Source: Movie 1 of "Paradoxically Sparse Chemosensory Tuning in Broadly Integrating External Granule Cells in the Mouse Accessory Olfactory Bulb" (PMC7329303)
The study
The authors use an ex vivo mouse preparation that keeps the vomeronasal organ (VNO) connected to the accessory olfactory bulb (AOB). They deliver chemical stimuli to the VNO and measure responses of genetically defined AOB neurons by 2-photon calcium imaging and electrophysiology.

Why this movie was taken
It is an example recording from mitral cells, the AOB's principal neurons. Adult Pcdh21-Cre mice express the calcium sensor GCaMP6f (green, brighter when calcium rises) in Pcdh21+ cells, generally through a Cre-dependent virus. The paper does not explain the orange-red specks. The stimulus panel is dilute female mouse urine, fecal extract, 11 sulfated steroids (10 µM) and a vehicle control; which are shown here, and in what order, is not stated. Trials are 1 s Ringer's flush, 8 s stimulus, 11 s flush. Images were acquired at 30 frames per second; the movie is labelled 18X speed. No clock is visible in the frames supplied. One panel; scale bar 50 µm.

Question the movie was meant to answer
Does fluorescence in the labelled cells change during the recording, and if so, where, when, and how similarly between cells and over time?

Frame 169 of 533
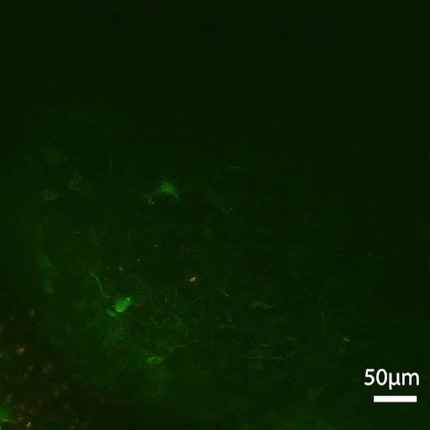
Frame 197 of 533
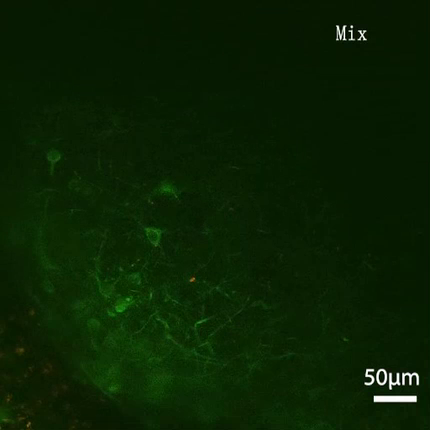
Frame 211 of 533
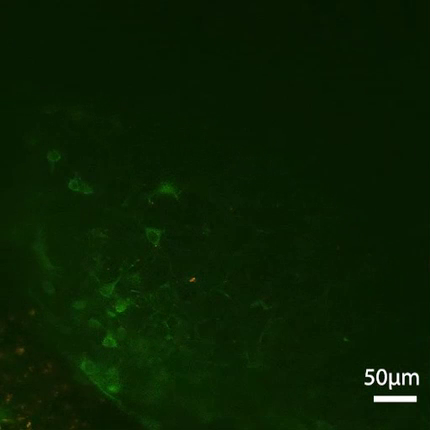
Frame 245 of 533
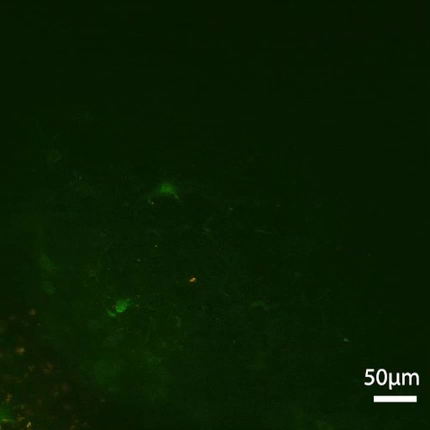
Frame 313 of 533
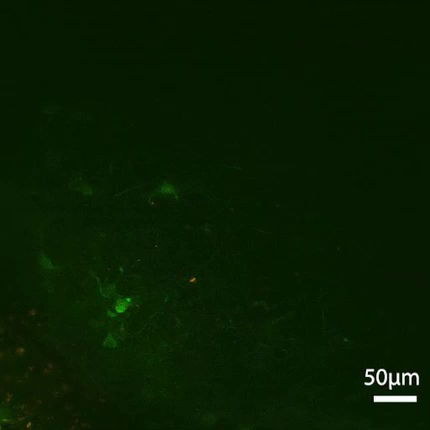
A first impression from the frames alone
One soma responds to three ligands, but the nearby curved process and punctum accompany only two of them. Seen: around E1050 (167-169) and A7864 (303-319) the soma brightens with a curved thin process. A small isolated punctum at the same spot is also visible at 167-169 and 303-313. At the comparable stage of E4105 (243-245) the soma is bright, but neither structure is evident. Known: AOB mitral cells extend several apical dendrites to different glomeruli. Inference: different ligands may reach this cell through different dendrites, so its multi-ligand tuning could be assembled in its arbor instead of coming from one broad receptor. The notes left those alternatives open. The E4105 response is weaker and the process may belong to another cell, so this is tentative.

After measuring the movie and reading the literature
One bright neuron, a neighbouring fibre tuned differently
In a single mouse recording, one nerve cell body brightened about equally for two steroid scents while a thin fibre beside it brightened for only one of the two, but each scent was given once and it is not shown that the fibre belongs to that cell.

Two tests this idea needs cannot be run on this movie: repeated trials of each ligand, and proof that the fibre belongs to the soma. Everything below is 1 soma, 1 fibre, 1 punctum and 1 trial per ligand.

AOB mitral cells reach several glomeruli, so broad tuning could come from one broad receptor or several narrower inputs. The first reader saw a soma lit by three steroids whose nearby fibre and punctum joined for only two.

For the fibre, this is seen. The soma rises from 22 to 83 grey levels for E1050, 27 to 72 for E4105, and to 85 for A7864. With the soma at 66-76, the fibre is 11.2 in E1050 and 2.8 in E4105; matching on the faster bright spot gives 12.0 and 3.0. The fibre's rise exceeds all 1500 random placements in E1050 and A7864, with no rise in E4105. All three local maxima on the fibre agree, but the proximal one is no stronger in E1050 than in MeOH. For the punctum, 'only two' fails: it responds weakly to E4105 (+3.4). Static specks, registration and other fine structures that light in E4105 argue against focus loss.

The soma also responds to the mix and P3817. It stays bright into E0893, where a new response and the A7864 tail cannot be separated. In mix, P3817 and feces the fibre and punctum brighten too, but a neighbouring cell and neuropil contaminate them.

What is untested is cause. Of 10 maxima with the fibre's tuning, 7 lie elsewhere, 77-216 um from the soma. This tuning is therefore common in the mesh, which slightly favours another cell's neurite; but those maxima could also be this cell's distant dendrites. A profile dip separates fibre from soma in A7864; my earlier evidence for a gap in E1050 did not hold up. A rate-threshold or decay account within one cell is weakened, not excluded: equal decay-corrected drive still gives different fibre signals.

The paper plots this field, somata with this profile, MC breadth and somatic calibration, and invokes heterotypic integration. I found no fibre comparison. V1rj2 and V1rj3 sensory neurons respond to both E1050 and A7864, so the fibre's tuning is ordinary. Only its link to this broader soma would be new. Other movies cannot test it. A filled cell, a volume and randomised repeats would decide.

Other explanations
1. First reader's reading: the fibre is a dendrite of this soma fed by E1050/A7864 input, with E4105 entering elsewhere (about 27%). For: matched-level split on two references; fibre at half-rise before the soma in E1050 (f161, f164) and A7864 (f292, f296). Against: no secure continuity; one trial per ligand; E0893 is confounded by the A7864 tail.

2. Same cell, but thin neurites need stronger firing or decay faster than the soma (about 20%). For: in the A7864 tail the soma stays at 75 while fibre and punctum fall; the punctum's small E4105 response. Against: at equal decay-corrected somatic drive (6-8, tau 12 frames) the fibre is 11.2 in E1050 and 2.9 in E4105, and E1050 peak drive is only about 1.2 times E4105 (10.6, 8.9); three other fine structures near the soma do follow it in E4105. Fig 6 relates spikes to MC somatic signal only, so it does not settle dendrites.

3. Two overlapping cells in the soma (about 5%): the E4105/E1050 ratio map is nearly flat across the body, lower at the bright spot.

4. Focus, drift, compression or display artefact (about 3%): specks, registration and E4105-responsive fine structures argue against.

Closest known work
Nearest opened: PMC7329303 (source): same field, multi-steroid MC somata and the heterotypic-integration idea. Left as new: only the within-recording split between one fibre and the soma beside it.
PMC4501179 (opened): V1rj2 and V1rj3 VSNs respond to E1050 and A7864; V1rj2 also to E0893. Same ligand pairing, but in sensory neurons; no E4105 hit in my passage search.
PMC10733964 (opened, passages): AOB mitral dendrites target multiple glomeruli; no ligand-specific dendritic imaging found.
PMC4294165 (opened, passages): AOB mitral afterdepolarisations, relevant to slow somatic decay; not dendritic tuning.
PMC10448113 (abstract only): multiglomerular mitral/tufted cells in Xenopus larvae; same question, other species.
PMC7244196, PMC3631763 (abstracts only): AOB mitral ensembles and dendrodendritic synapses; different.
Wagner 2006 is known to me only as cited.

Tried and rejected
Weaker E4105 soma as the whole explanation: rejected at matched soma, matched bright spot and matched decay-corrected drive. Drift or focus: rejected. Two overlapping somata: not supported. Mix and P3817 as extra positives: rejected, neighbouring cell contaminates them. My own example of a distant narrow spot at (167,299), from a check (+1.4 in E4105), is withdrawn: with a nearer baseline it does respond to E4105 (z 15.1). My claim of no proximal fibre signal in E1050 is withdrawn as insecure. NMF mixed structures and was not used for ownership. The red-speck centroid check failed (NaN). JGC Movie 2 maps were too noisy to use.

